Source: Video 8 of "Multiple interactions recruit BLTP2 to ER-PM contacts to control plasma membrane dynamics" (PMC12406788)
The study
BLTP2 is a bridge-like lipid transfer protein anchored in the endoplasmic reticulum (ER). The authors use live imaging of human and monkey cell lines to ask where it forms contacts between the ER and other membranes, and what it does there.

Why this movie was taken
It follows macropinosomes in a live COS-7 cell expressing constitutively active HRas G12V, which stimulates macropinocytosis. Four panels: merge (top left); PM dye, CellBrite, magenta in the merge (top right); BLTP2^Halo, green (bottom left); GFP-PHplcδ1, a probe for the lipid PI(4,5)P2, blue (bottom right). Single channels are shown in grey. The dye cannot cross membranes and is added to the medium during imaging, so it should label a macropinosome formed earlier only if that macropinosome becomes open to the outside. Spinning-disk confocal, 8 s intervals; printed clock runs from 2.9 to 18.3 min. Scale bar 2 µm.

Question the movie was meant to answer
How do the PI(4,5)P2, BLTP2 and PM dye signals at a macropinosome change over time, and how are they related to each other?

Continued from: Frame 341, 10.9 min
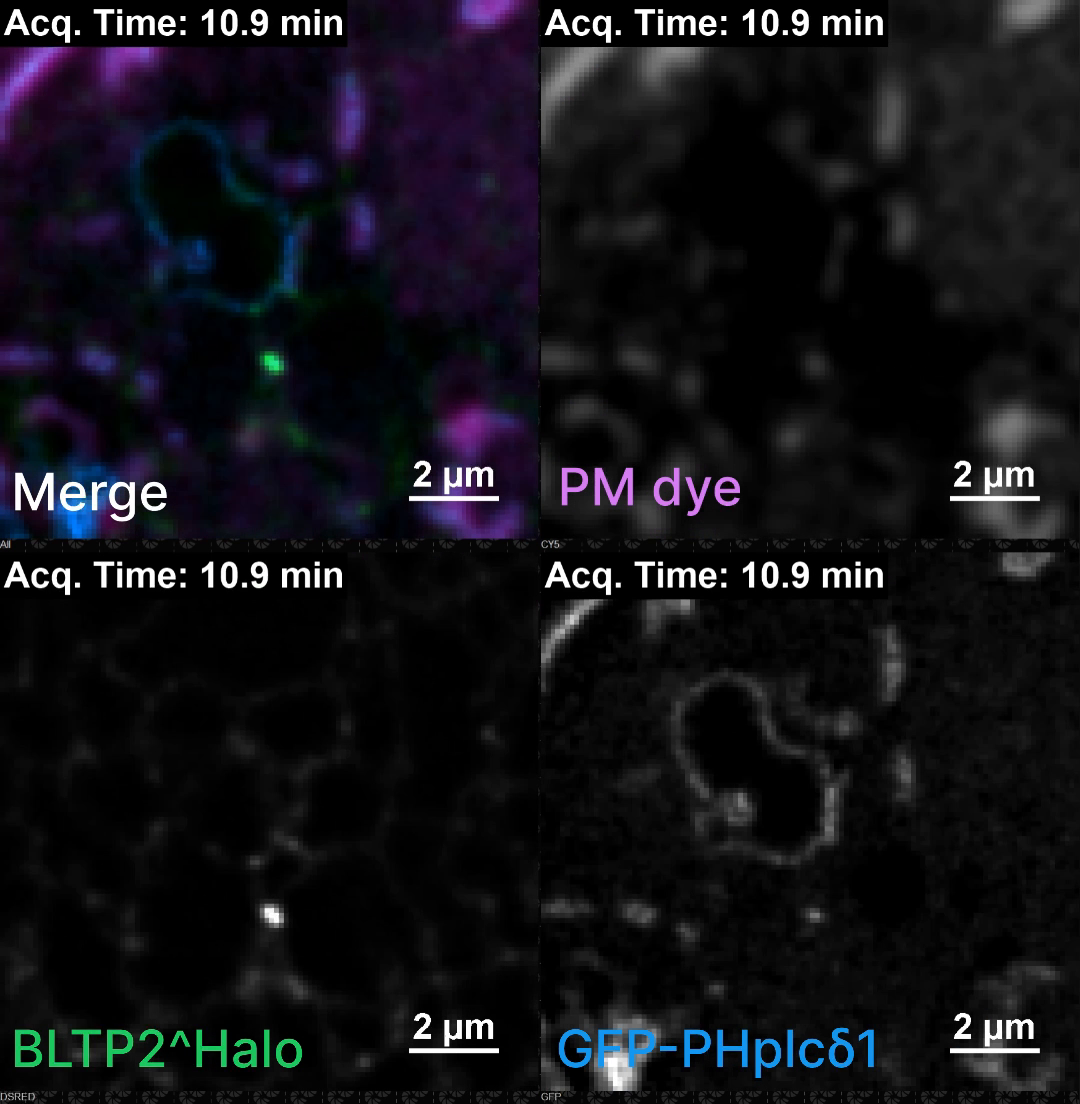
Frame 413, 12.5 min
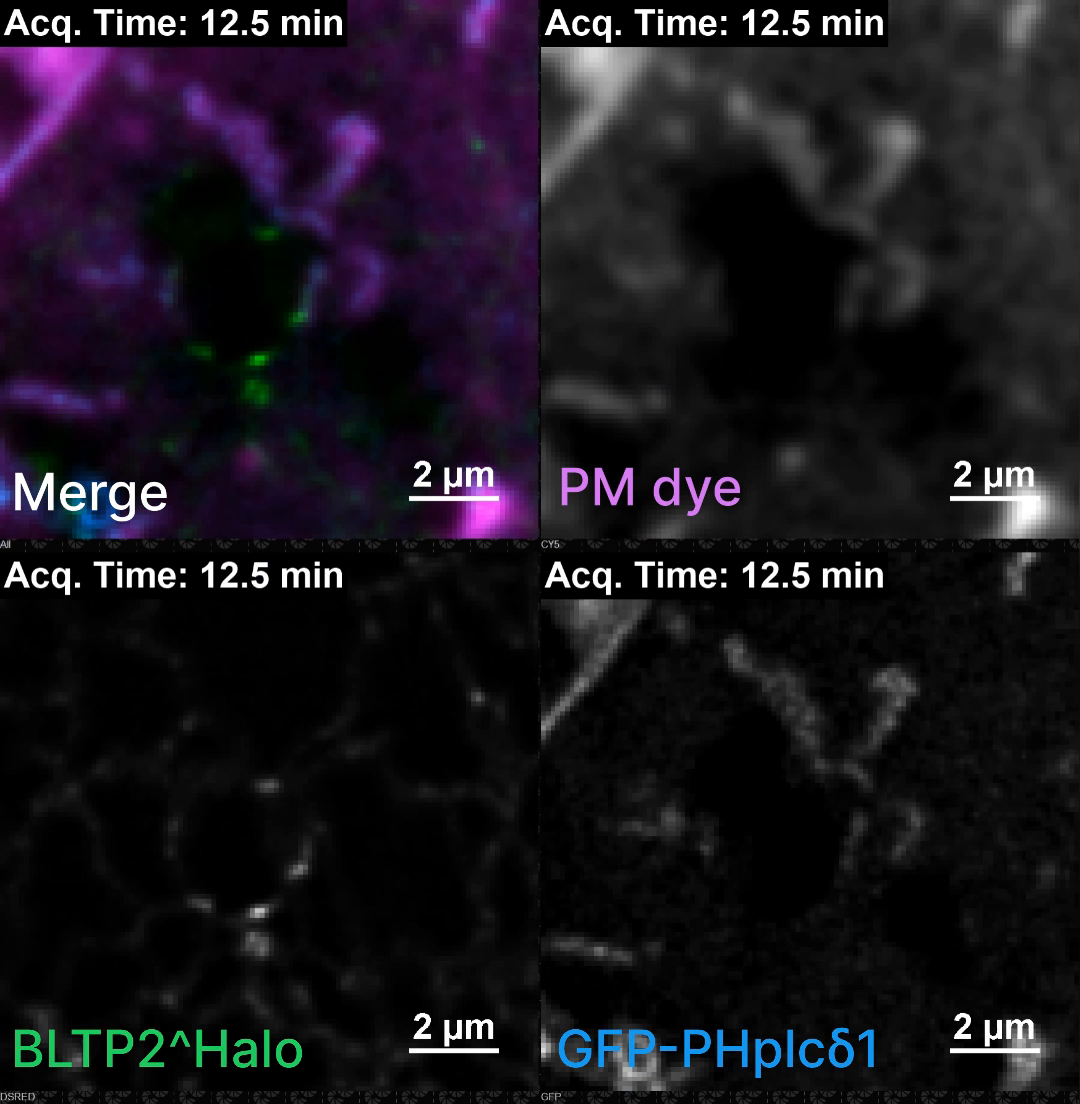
The macropinosome completes its PI(4,5)P2 loss while ER contacts containing BLTP2 build up around it. The PHplcδ1 rim stays faint but continuous until about 11.9 min, then becomes barely detectable by 12.2 min and is gone by 12.5 min. With the earlier drop, the lipid is therefore lost in two steps separated by about a minute. Surface folds and invaginations keep both probe and dye, so the loss is specific to this membrane. The remaining flank segment carries dye and probably belongs to the adjoining fold.

BLTP2 patches on the lower rim are clear from about 11.1 min and reach four or five around the rim by 12.5 min, one of them where the dye-positive fold touches the flank. Recruitment thus begins at low PI(4,5)P2 and persists after its loss. Another membrane lipid or an adaptor protein may hold these contacts, although some could sit on fine invaginations touching the rim. The distal contact disperses with its PI(4,5)P2 spot by 11.4 min; a streak later reforms beneath the macropinosome.

The rim remains dye-free, still consistent with sealing. Its lower lobe rounds up as the cleft opens out.

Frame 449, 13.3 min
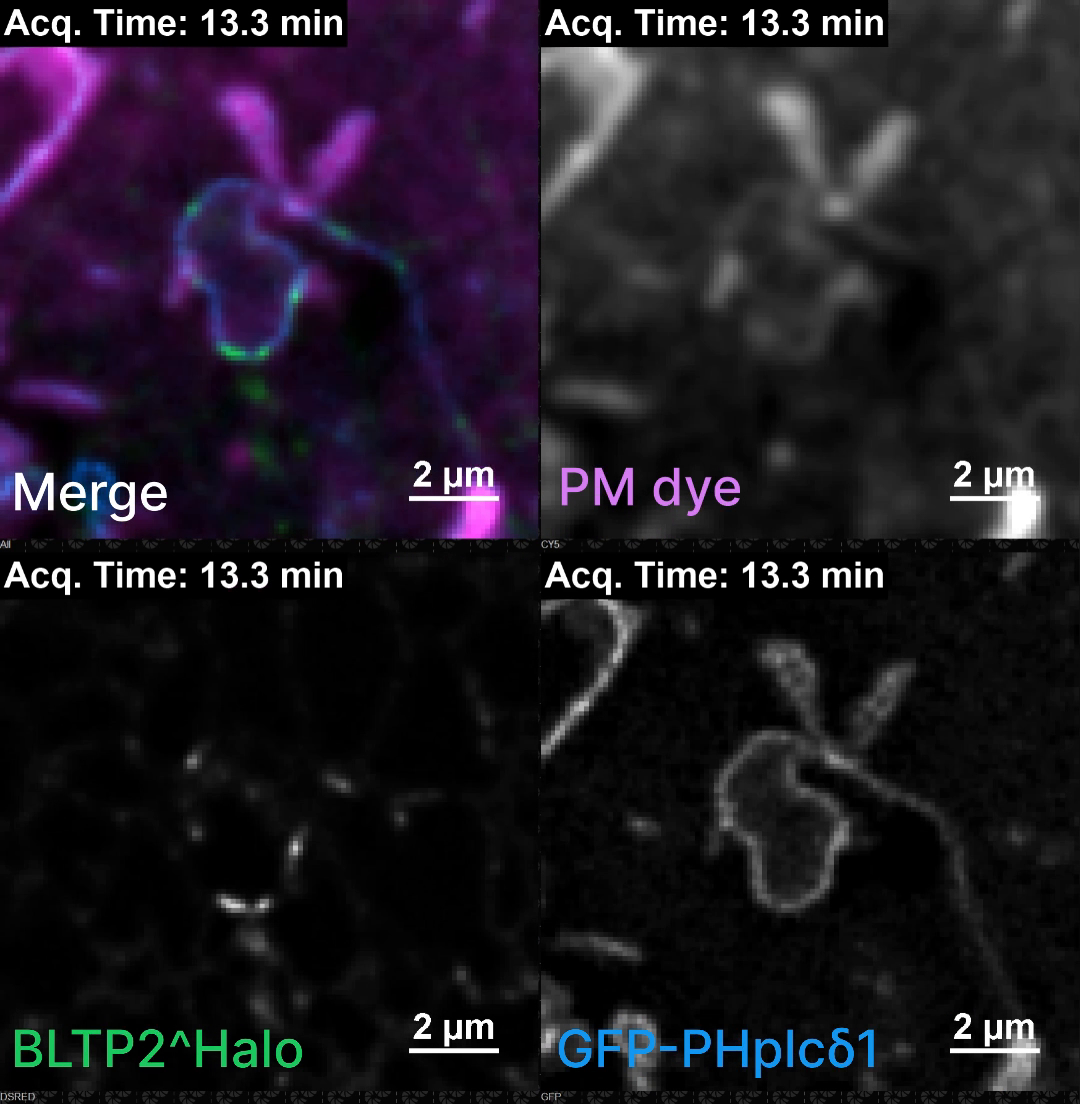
The macropinosome regains plasma membrane-like identity and probably opens to the medium. PI(4,5)P2 is still undetectable at 12.7 min, but PHplcδ1 outlines nearly the whole rim by 12.9 min and strengthens through 13.3 min. Faint dye becomes visible on this formerly dye-free membrane from about 13.0 min, favouring fusion with the surface over local PI(4,5)P2 synthesis alone. PI(4,5)P2 diffuses at about 0.3 µm²/s in plasma membrane (PMC9698391), fast enough to spread from a neck over a vacuole this size in some tens of seconds or less, but no neck is resolved. Dye may lag because entry is restricted or because it is harder to detect. The compartment buckles and its lumen loses its dark contrast within about 20 s, although its outline area hardly changes. This suggests that it flattens first as fluid escapes, though out-of-focus membrane could contribute. The earlier PI(4,5)P2 loss was therefore reversible, not an irreversible step in maturation.

BLTP2 patches were present before this return, then join into an arc along the lower rim and roughly double in intensity by 13.3 min. PI(4,5)P2 or opening may thus reinforce these ER contacts but did not visibly initiate them. A long, thin PI(4,5)P2-positive membrane also appears beside the macropinosome, with BLTP2 puncta and weak dye; it may border the adjacent vacuole.

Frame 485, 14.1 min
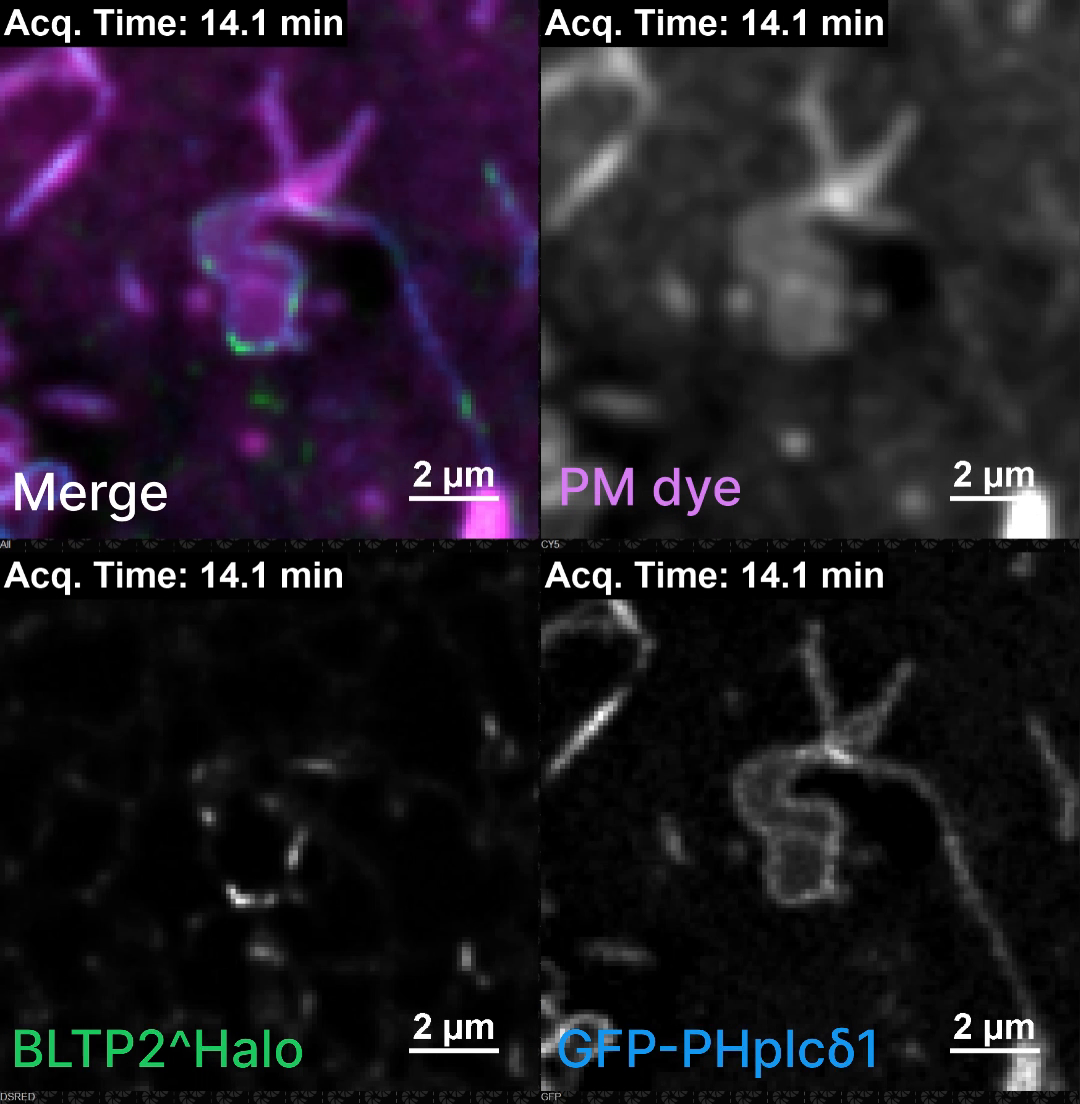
The macropinosome is now clearly accessible to the medium and is collapsing, which strengthens the case for fusion with the surface. The impermeant dye rises quickly by 13.5 min and then covers the whole profile, not just the rim. Because this dye labels membrane, the filled look probably comes from stained membrane above and below the focal plane as the compartment flattens. PI(4,5)P2 returned about half a minute before this strong labelling. The PHplcδ1 rim persists while the compartment buckles into an S shape and its outline, steady near 9 µm² until 13.5 min, shrinks by about a third by 14.1 min, as expected if fluid escapes faster than membrane is removed. Its upper rim meets a brightening dye-positive junction of surface folds, a possible opening site, though no neck is resolved.

BLTP2 remains in an arc below and patches along the flanks, having levelled off after 13.5 min. These ER contacts survive reopening and early collapse without spreading evenly over the PI(4,5)P2-positive membrane. The long membrane bordering the dye-dark vacuole gains PHplcδ1 signal and keeps discrete BLTP2 puncta, but most of its length carries little dye.

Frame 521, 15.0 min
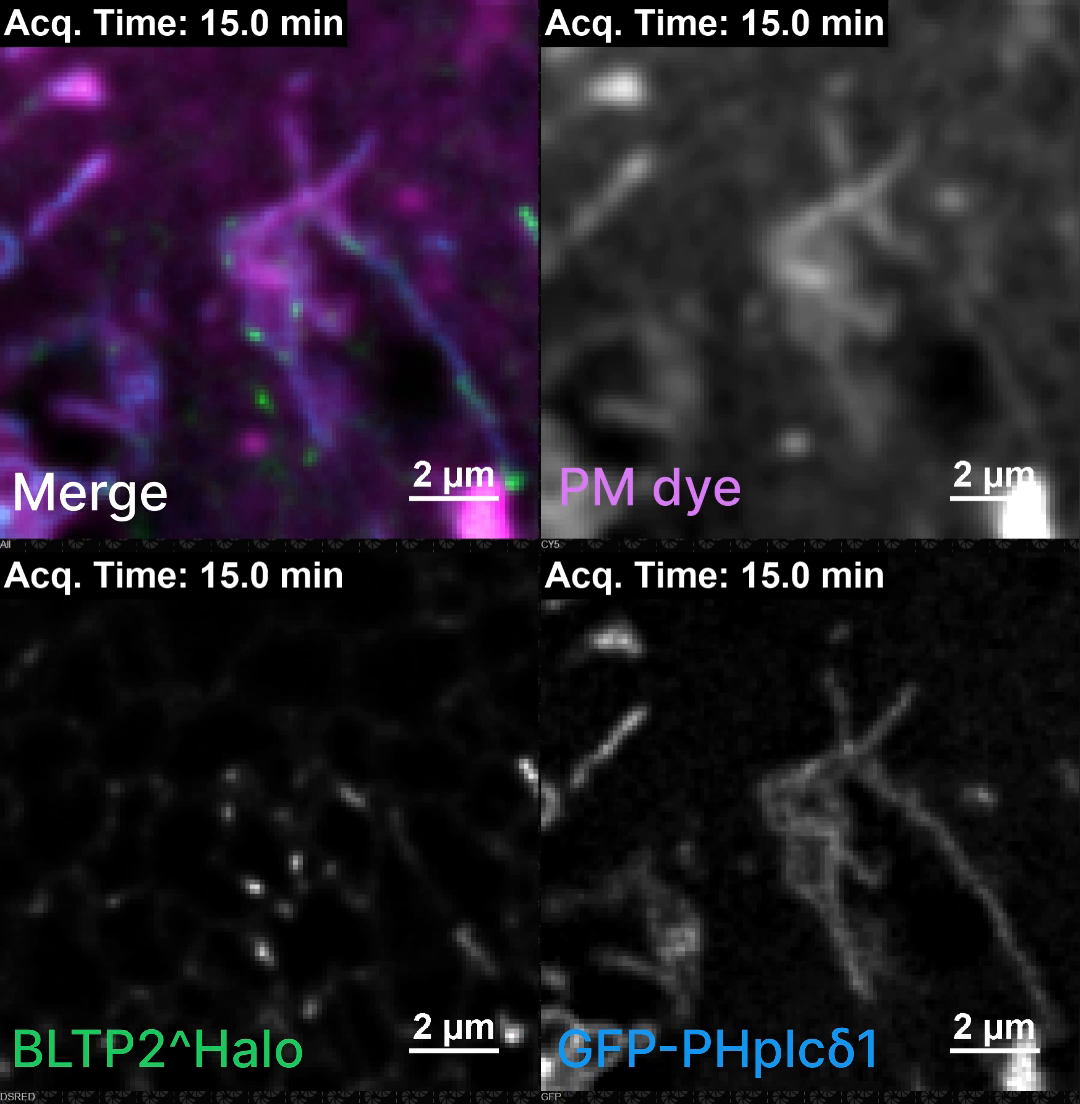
The reopened macropinosome loses its vacuole form and is being absorbed into the surface folds, completing the collapse. Its PI(4,5)P2-positive outline contracts while still enclosing a rounded lower lobe until about 14.6 min, then crumples within roughly 20–30 s into narrow pleats joined visually to the dye-positive junction above. Dye changes from a broad fill to folds and streaks, as expected if fluid has drained and opposing membranes come together. A side branch and, from 14.8 min, a tapering tail extend from it, probably surplus membrane drawn out by cytoskeletal forces, though neighbouring folds could be entering focus.

BLTP2 holds its lower arc until about 14.8 min, then breaks into separate puncta while PI(4,5)P2 persists. Contacts are probably being remodelled as the membrane folds; the new tail recruits little BLTP2.

The dye-dark vacuole moves away as the long PI(4,5)P2-positive membrane straightens, so that membrane is probably a separate fold or invagination, not the vacuole's rim. The vacuole itself shows no clear PI(4,5)P2 rim, consistent with remaining sealed.

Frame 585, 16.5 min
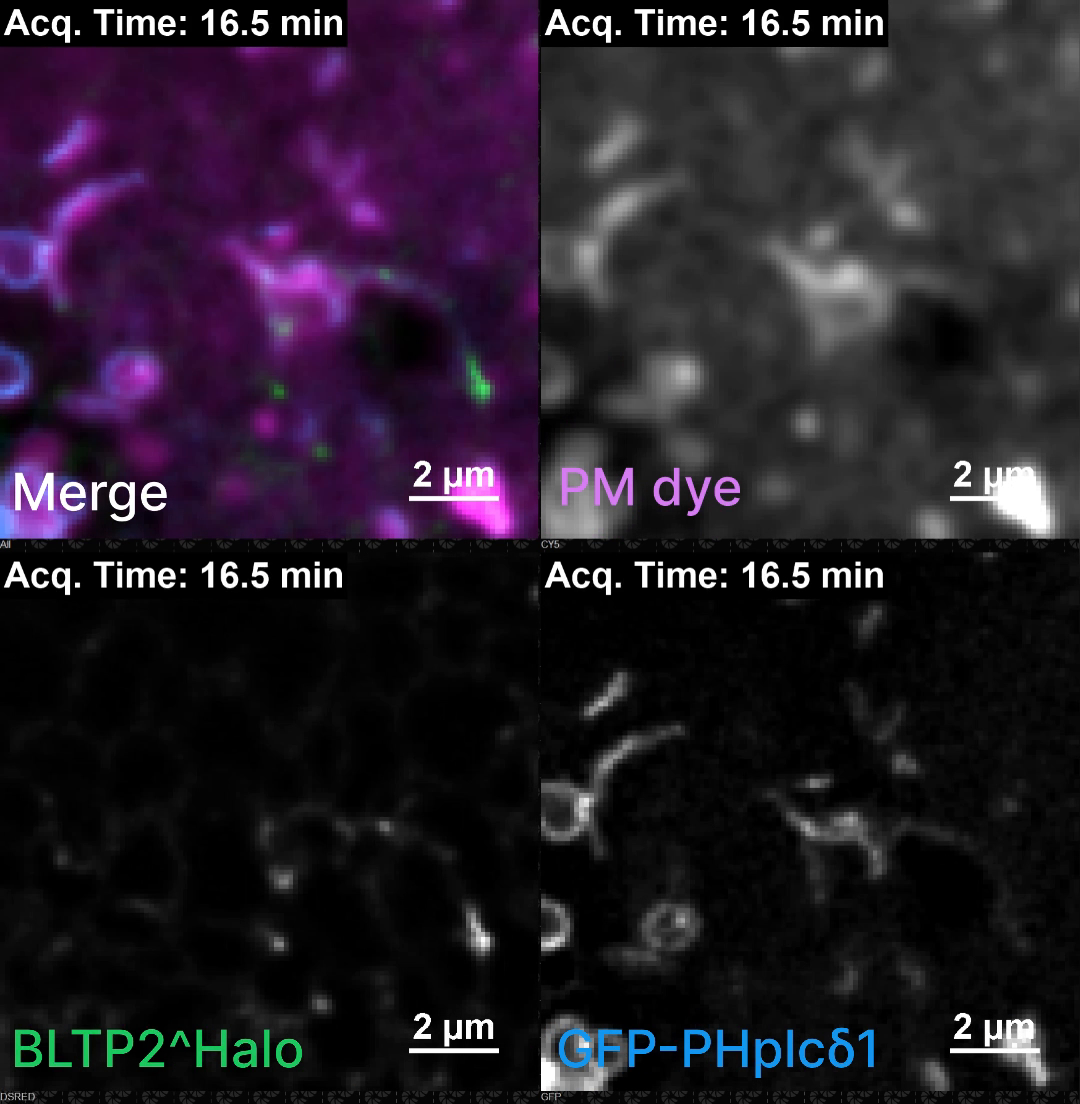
The reopened macropinosome finishes collapsing into a compact knot of membrane. Its pleats shorten, and the junction of surface folds pulls apart from it between about 15.7 and 16.0 min, so any link there has broken or left focus. The tail thins but keeps its PI(4,5)P2 until about 16.4 min, then only a stub is left at 16.5 min. Such a sudden loss could be rapid retraction, breakage or a slip out of focus. Dye stays strong in the knot, as expected for folded membrane reached by the medium.

BLTP2 puncta thin out as the tail goes, but one remains at the knot's base and two persist where little PI(4,5)P2 is left. On the long membrane, now arching over the dye-dark vacuole, BLTP2 gathers into a bright distal streak while PHplcδ1 fades. Contacts again outlast high PI(4,5)P2.

Nearby, a dye-positive patch loses PI(4,5)P2 by about 15.7 min; a PI(4,5)P2-positive ring appears there by 16.4 min. This could be lipid return or another vacuole entering focus; earlier dye labelling means dye cannot test for reopening.

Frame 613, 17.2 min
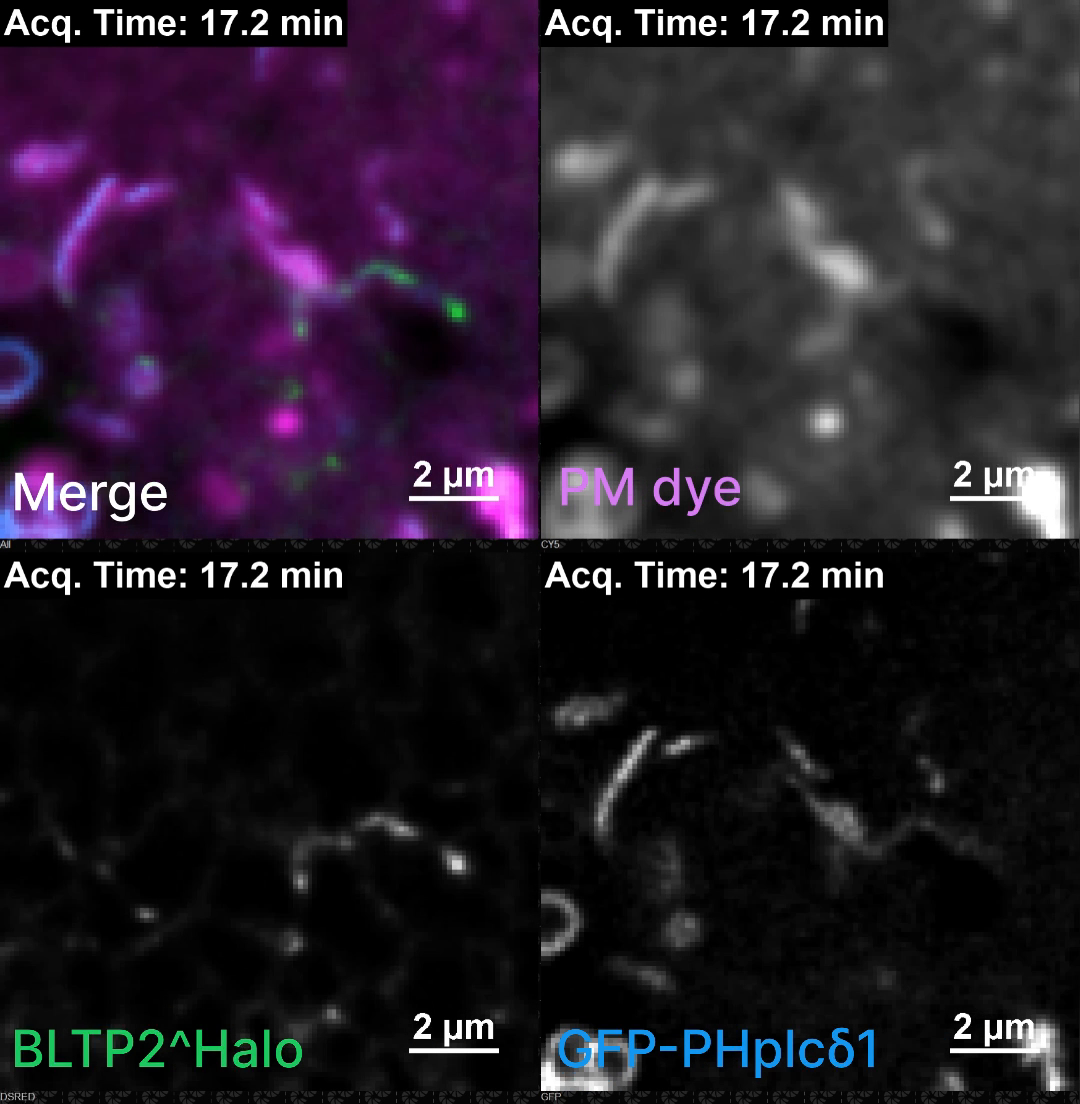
The reopened macropinosome's remnant thins from a knot into a narrow fold, as expected if its surplus membrane is being drawn into the surface. Its side pleats and lower loop vanish by about 16.7 min; the body compacts, with PHplcδ1 and dye both brightest near 16.9 min, then stretches into a slanting streak as both dim. Because the two membrane signals rise and fall together, the change mainly reflects how densely membrane is folded in focus, not PI(4,5)P2 turnover.

BLTP2 contacts redistribute along the long membrane, whose faint PI(4,5)P2-positive line now looks continuous with the remnant's base. BLTP2 extends along its proximal part as the distal streak shortens to a punctum closer to the remnant, while the membrane kinks. This suggests a retracting tubule gathering its contacts. Its low PHplcδ1 and dye again show that BLTP2 does not scale with either.

A neighbouring vacuole loses its PI(4,5)P2 rim between about 16.7 and 17.2 min but keeps weak dye, while the adjoining fold keeps both, resembling post-sealing lipid loss. The nearby dye-positive ring shrinks to a spot by 17.2 min as a BLTP2 punctum brightens on its edge. This resembles the larger macropinosome's collapse with BLTP2 attached, though a shift in focus could also shrink it.

